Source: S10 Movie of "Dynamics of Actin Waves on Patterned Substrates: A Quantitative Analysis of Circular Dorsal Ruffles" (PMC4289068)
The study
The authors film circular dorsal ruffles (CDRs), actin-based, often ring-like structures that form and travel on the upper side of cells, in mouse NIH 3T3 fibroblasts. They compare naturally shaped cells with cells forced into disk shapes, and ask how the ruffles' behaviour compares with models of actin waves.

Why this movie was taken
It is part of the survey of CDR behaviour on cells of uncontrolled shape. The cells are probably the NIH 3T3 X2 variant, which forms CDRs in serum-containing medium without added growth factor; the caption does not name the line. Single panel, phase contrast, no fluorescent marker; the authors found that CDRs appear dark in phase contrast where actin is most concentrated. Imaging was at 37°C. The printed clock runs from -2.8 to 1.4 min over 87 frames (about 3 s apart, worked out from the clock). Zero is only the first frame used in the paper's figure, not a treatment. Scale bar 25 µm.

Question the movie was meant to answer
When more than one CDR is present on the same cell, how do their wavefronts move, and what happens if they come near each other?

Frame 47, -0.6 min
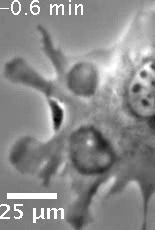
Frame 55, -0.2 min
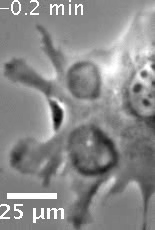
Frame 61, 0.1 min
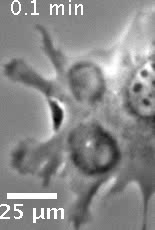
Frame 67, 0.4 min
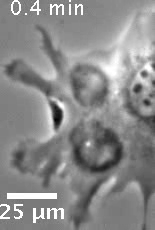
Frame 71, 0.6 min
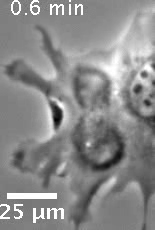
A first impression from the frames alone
Facing fronts weaken together while still separated, before any visible contact. Seen: both facing arcs lose contrast from about -0.4 min, when the notes measure roughly 14 µm between them. The upper ring opens at 0.1 min and the lower rim breaks up by 0.4 min, while other parts of both rims stay dark or darken. Annihilation on contact does not by itself predict such early loss. Inference: a diffusible activator or actin pool may be depleted between the rings, inhibition may run ahead of each front, or membrane tension may couple them. Phase contrast could miss a weak leading actin zone, so contact may come earlier than it looks.

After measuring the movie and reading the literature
Approaching actin rings fade before they touch
In one filmed cell, the facing parts of two ring-shaped actin ruffles faded while still about 12 to 17 micrometres apart and before they merged, an event the authors already report from this same movie.

What could not be settled comes first. There is one collision, in phase contrast, with no clean second pair among five other movies. Whether the neighbour causes the fading, and how, is therefore untested.

What is seen: two circular dorsal ruffles grow towards each other on one fibroblast and fade where they face. Against the gap background, the upper facing arc falls from 62 grey levels (frame 40) to 18 (frame 62), and the lower from 57 (frame 46) to 20 (frame 68), while the lower ring's far rim deepens from 71 to 100. Of twelve sectors per ring, exactly one on each falls below half its earlier depth, and on both rings it lies on the neighbour's side. The gap is 13.5-14 µm at frame 50, as the first reader said. Extracellular background is steady.

Several measurements limit this. The upper arc starts about six frames before the lower. On the lower ring only part of the facing rim fades: 240° strongly, 270° mildly, 300° not by frame 67. The upper arc partly recovers, from 18 to 28. Some sectors away from the neighbour also fade, and the gap itself brightens by 12 levels.

Lone rings are a mixed control. During expansion, 0 of 12 sectors in S11 and 1 of 12 in S2 pass the same threshold. But S2 loses its bottom sector briefly, and one side of S11 later decays, which the Fig. 4 legend calls instability. A neighbour is thus not required for sector loss. I put neighbour interaction at about 50% and local instability or substrate at about 35% (inference).

I first read the faint edges as creeping to 4 µm. The tracker failed its control: before any ring formed it drifted as far. Edges are supported to about 8 µm at frame 66 in three of three column sets; closer approach is not shown.

The source paper already reports the finding. Its text gives annihilation at a typical 12 µm, Fig. 3E,F plots this very movie with that gap, and the Discussion argues for an invisible regulator wave ahead of the front. S1 Text adds no collision analysis; S2 Fig links dark phase to actin. A later actin-conserving model has colliding rings fuse. Left as new are only sector-level details of one event, and possibly that fading precedes arrest. The value is low.

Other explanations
1. Local substrate, age or front instability, unrelated to the neighbour, about 35%. For: sector loss in both lone rings; the gap brightens; non-facing sectors fade too. Against: the strongest loss is on the facing side on both rings and precedes fusion. Not excluded with n = 1.
2. Overlap of phase halos lowers apparent contrast in the narrow gap, about 10-12%. For: gap brightens by 12 levels. Against: the upper arc has lost about a third of its depth by frame 48, when the gap has brightened by about 5. No halo model was run.
3. Fronts already touch through a weak zone invisible in phase contrast. Not testable here; it is a version of the authors' own view of an invisible regulator wave. S2 Fig shows dark phase following strong actin but does not resolve weak actin ahead of a front.
4. Focus, splice or compression artefact, below 3%: background is steady and other rims darken at the same time.

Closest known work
PMC4289068 (source, opened): same movie, same fading before contact, same suggestion of a preceding regulator. What is left as new is minor: per-sector values, the earlier fading of the upper arc, and the darkening of the far rim. PMC5481797 (opened, passages): actin-conserving bistable model; two colliding circular fronts fuse into one, said to agree with the source paper; fading at a distance is not addressed in the passages read. PMC4373947 (opened): figure correction, unrelated. PMC5902610, PMC3080874 (search listing only, not opened): ruffle wave models or excitability.

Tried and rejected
Advance of faint edges to 4 µm: withdrawn as shown, after the null and reverse tracking tests. Columns 76-81 and 92-97 locked onto other structure; columns 84-89 lost the lower edge after frame 70. Sectors at 30-60° of the lower ring had unreliable edge radii. Top and bottom rim finder hit its window limits outside frames 50-80 and is not used there. S14 as a repeat: circle off centre and 12 s sampling, a visual statement only. S12 as a repeat: contours cover the rims. Display or focus artefact rejected.

